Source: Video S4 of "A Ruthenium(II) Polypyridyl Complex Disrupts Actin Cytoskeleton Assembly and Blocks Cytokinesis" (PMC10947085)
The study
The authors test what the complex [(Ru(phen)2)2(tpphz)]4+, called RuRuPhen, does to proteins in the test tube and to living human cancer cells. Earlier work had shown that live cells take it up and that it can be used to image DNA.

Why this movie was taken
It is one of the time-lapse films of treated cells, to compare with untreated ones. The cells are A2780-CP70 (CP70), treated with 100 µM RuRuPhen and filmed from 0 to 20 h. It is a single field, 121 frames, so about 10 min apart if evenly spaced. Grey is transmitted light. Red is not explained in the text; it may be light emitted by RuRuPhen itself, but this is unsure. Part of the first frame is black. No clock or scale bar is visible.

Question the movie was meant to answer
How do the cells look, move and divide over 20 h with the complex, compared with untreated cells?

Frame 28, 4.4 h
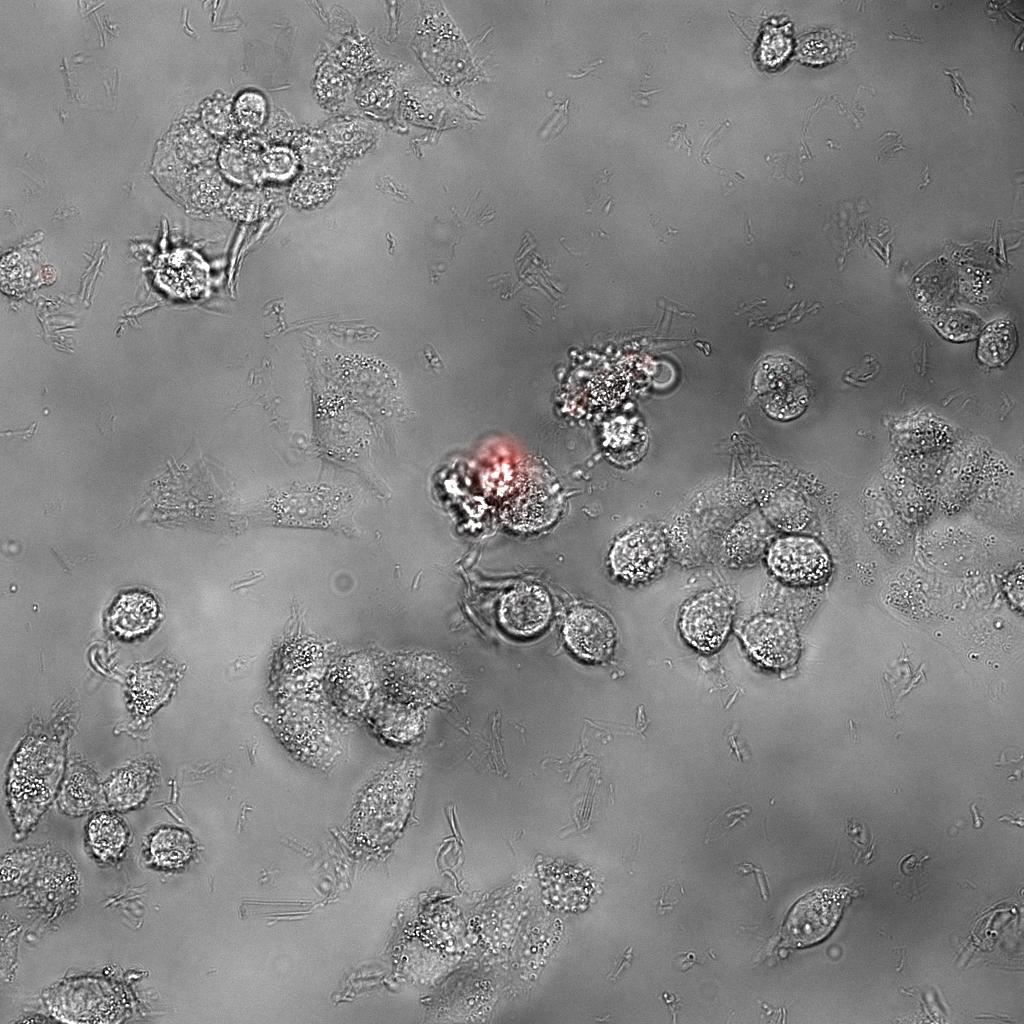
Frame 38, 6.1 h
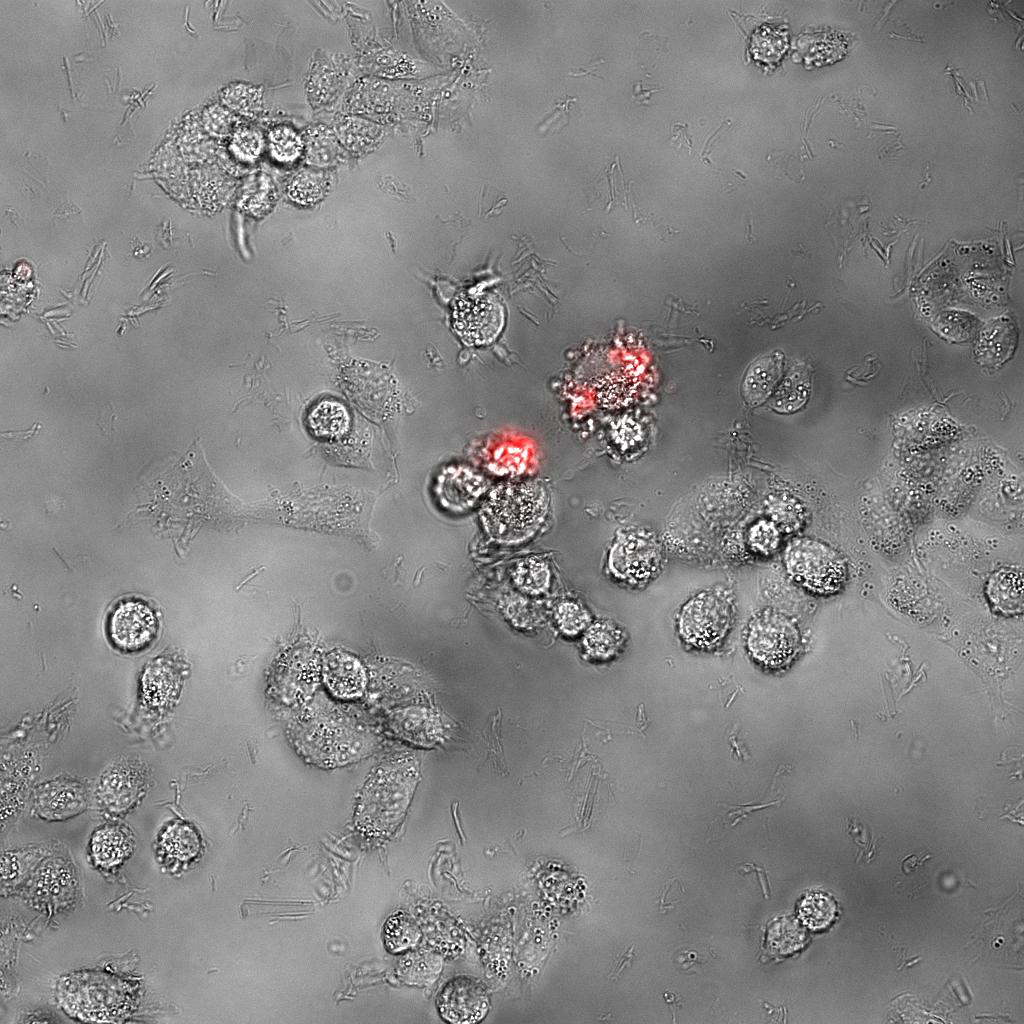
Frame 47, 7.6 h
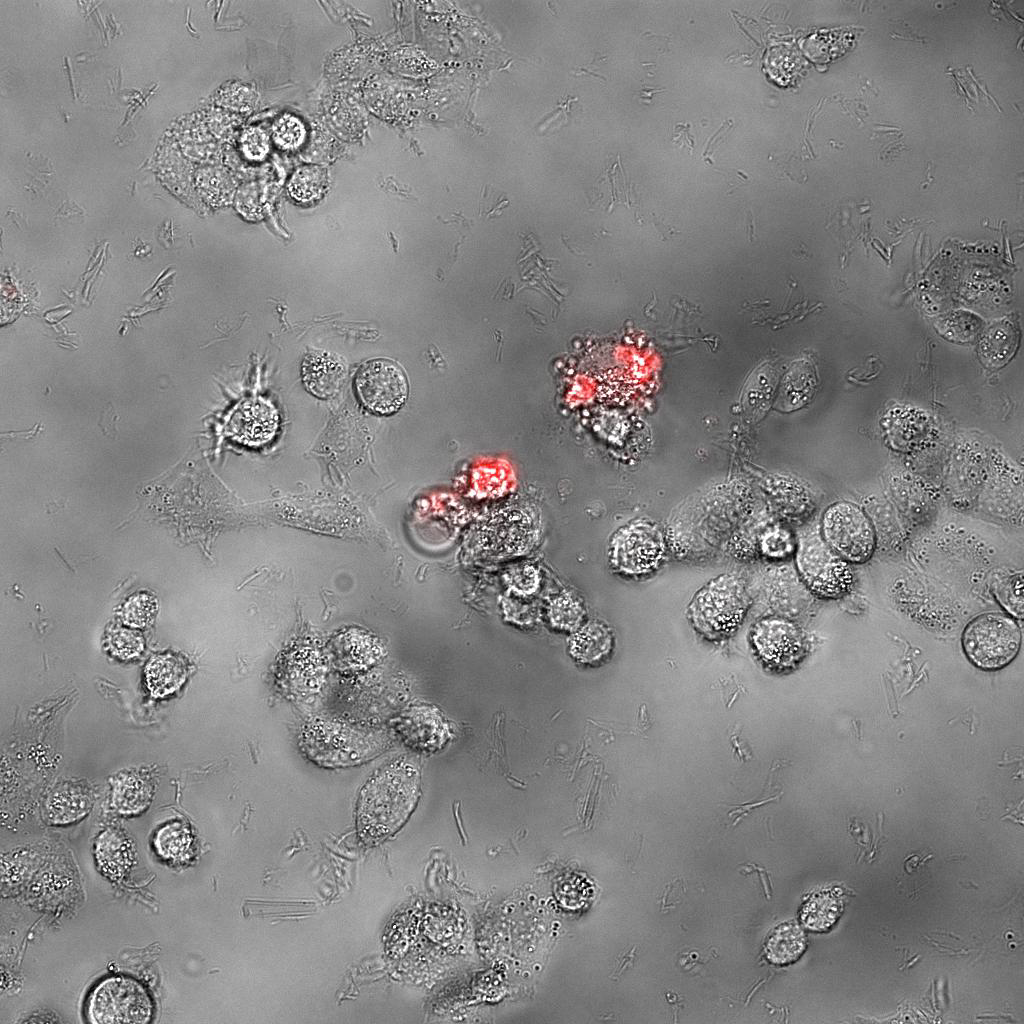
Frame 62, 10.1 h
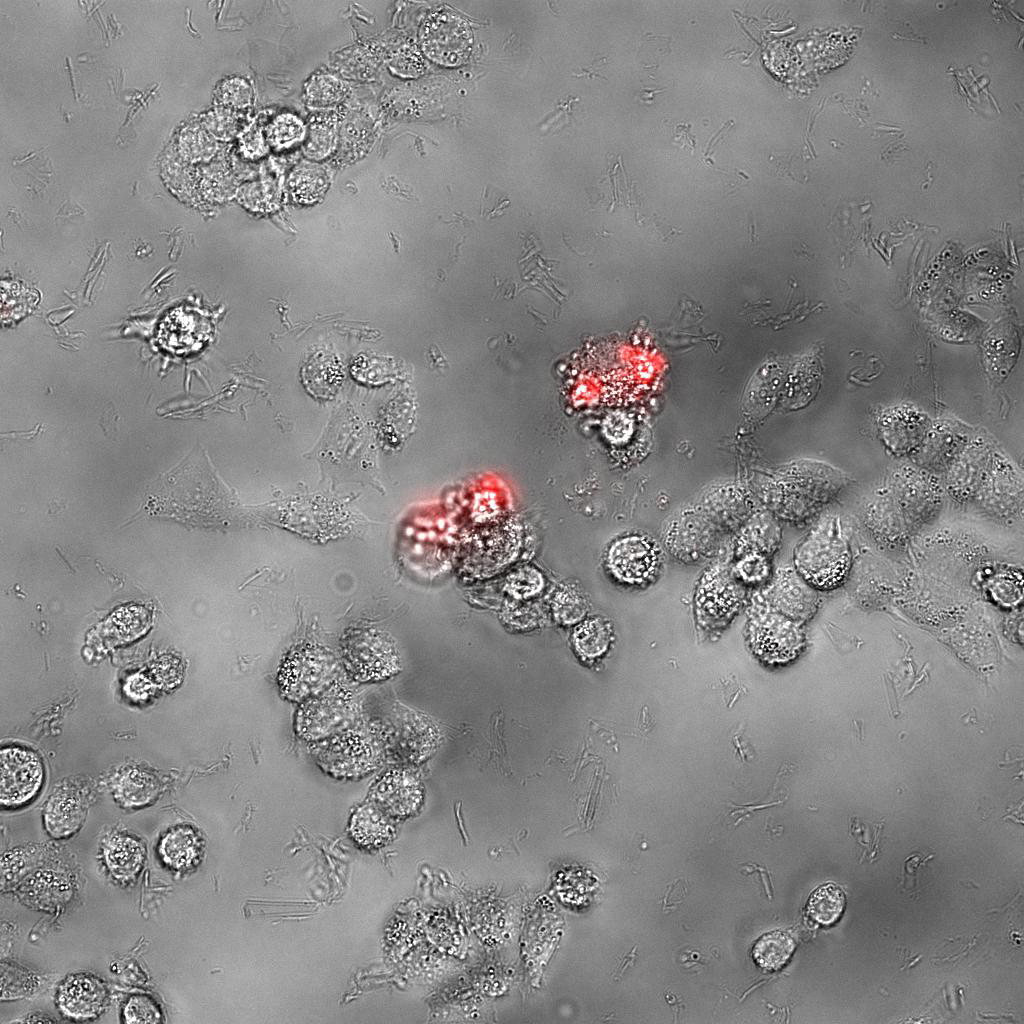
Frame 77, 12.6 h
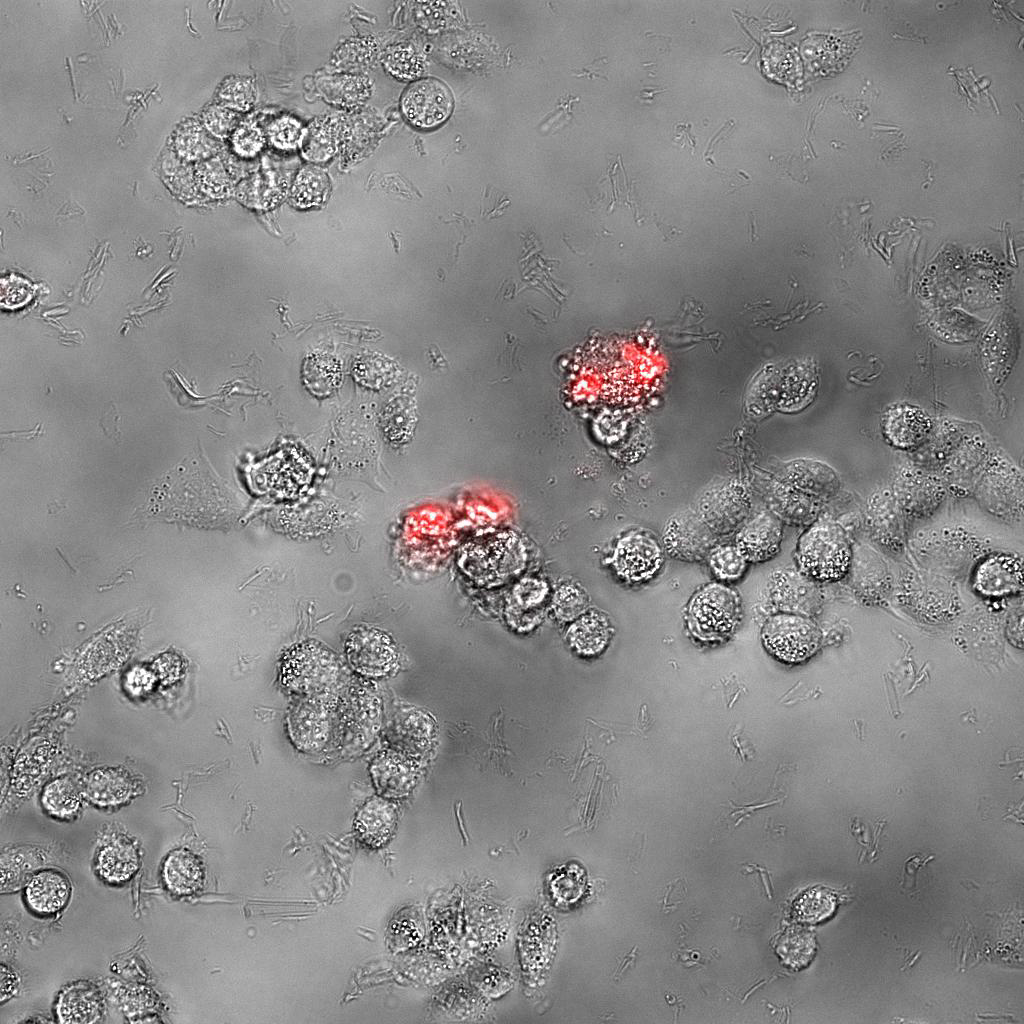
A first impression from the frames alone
Division may be the step at which cells lose spreading. Seen: several cells were flat or elongated before mitosis but leave daughters that are still compact or round hours later, while the large thin cell left of centre, with no division seen, stays spread to 20 h. There are exceptions, such as one daughter that flattens at 6.1 h and daughters that elongate after about 7.7 h. Known: respreading after mitosis needs new actin assembly and adhesions. Inference: a partial actin defect could leave existing adhesions intact yet block their rebuilding, so compactness would build up with each division rather than with time in drug. Selective attention to visible pairs could create this impression.

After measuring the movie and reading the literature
Some daughters stay round; division not proven cause
In cancer cells filmed with an actin-blocking ruthenium compound, most daughters of the four flatter dividing cells that were followed stayed round for hours, but one flattened at once, another did so in a second treated film, and too few undivided flat cells could be measured to say that division itself is the cause.

The first reader proposed that, in CP70 cells filmed with RuRuPhen, division is the step at which cells lose their flat shape, because old adhesions survive a partial actin defect but cannot be rebuilt. Two tests are needed: do treated daughters fail to respread where untreated ones succeed, and do undivided flat cells keep their area? The second is not decided. Only two undivided flat cells were followed; one stayed flat and the other lost 43% by hand outline but 17-29% by automatic edge, which is within measuring doubt. No full or blind count of divisions was made.

The round daughters are real. Eight divisions were followed by eye. Four began from flatter mothers, and five of their eight daughters stayed compact to the last frames seen; one elongated after about eight hours, one was lost in a clump, and one flattened within two to four frames. This count favours a delay after mitosis. So does the contrast with three clear untreated divisions, which respread in about three to nine frames.

But the strict rule fails. The fast daughter reached 4354 px2 against 5466 for its whole mother, while its sister stayed near 1800. A daughter in the second treated film was flat within two to four frames. The other four divisions, including both in the chain named by the reader, began from cells that were already round, so division did not make them so. Persistently round cells also occur in both untreated films. Four cells right of centre stayed round to 20 h with no mitosis seen, but they were round from the start and do not test loss of spreading.

A daughter is half a cell, so smaller outlines are expected: pairs summed to 0.96-0.99 of the mother's area, as in one untreated pair (0.96). That does not prove normal respreading, because rounding alone could give such sums.

My best reading is uneven weakening of spreading both before and after division, with a partial delay in respreading close behind. The paper already reports reduced spreading and stress-fibre loss within an hour, and its Fig. 5a shows compact treated daughters beside a flattened untreated pair. Its plot of round and spread cells, Fig. S6a, could not be displayed. Cause and mechanism are untested here, and there are no pre-drug frames. Frame 2 is partly a copy of frame 31 and is no true start.

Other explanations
(1) Drug makes prompt respreading less frequent without abolishing it, the weak form of the first reader's idea: about 35%. For: 5 of 8 daughters of flat mothers stay compact, 3 of 3 clear untreated divisions respread, and paper Fig. 5a shows one treated and one untreated example of the same contrast. Against: selected events, persistently round cells in both untreated films, no matched undivided cells. (2) Strict rule, division blocks respreading: about 4%. Against: two treated daughters flat in 2-4 frames. For: the compact pairs and the thin cell that stays flat with no division seen. (3) Joined daughters hold each other round until the bridge resolves: not exclusive, low. For: far-left pair round while joined (f39-58), flat after apparent merging (f59-71), 1 case, no nuclear or membrane label. (4) Crystals, visible in both treated films and not seen in controls, hinder adhesion: untested. (5) Selective attention: spread cells are faint, round ones conspicuous; the automatic mask could not remove this bias. Rivals 3-5 together about 6% as the main cause.

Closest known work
Nearest, opened: PMC10947085, the source itself: same cells and drug, inhibited spreading, compact treated daughters in Fig. 5a. Left as new: only the unproven division-aligned comparison and the mixed fates of sisters. PMC10165398 (opened, passages only): HeLa interphase cells round after partial loss of adhesion, actin- and ROCK-dependent, and mitotic cells keep some adhesions to guide respreading; different trigger (Accutase). PMC8538513 (opened, passages only): other Ru polypyridyls and cell detachment; no division-linked shape change in the passages seen. PMC10104879 and PMC9106588 (abstracts only): mitotic changes of integrin adhesion. Seven searches found no test of an actin drug that blocks only post-mitotic respreading; they cover titles and abstracts only.

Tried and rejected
Whole-field texture mask: failed in the treated film. Frame 2 as time zero: rejected, spliced from frame 31. Overlays of outlines: picture limit, replaced by the edge fit. My earlier use of the shrinking neighbour and of U1-U4 as refutation: weakened, because the first is within edge-fit doubt and the second were round from the start. Equal pair and mother areas as proof of normal respreading: rejected on geometry. Far-left merging: kept as one unlabelled case.

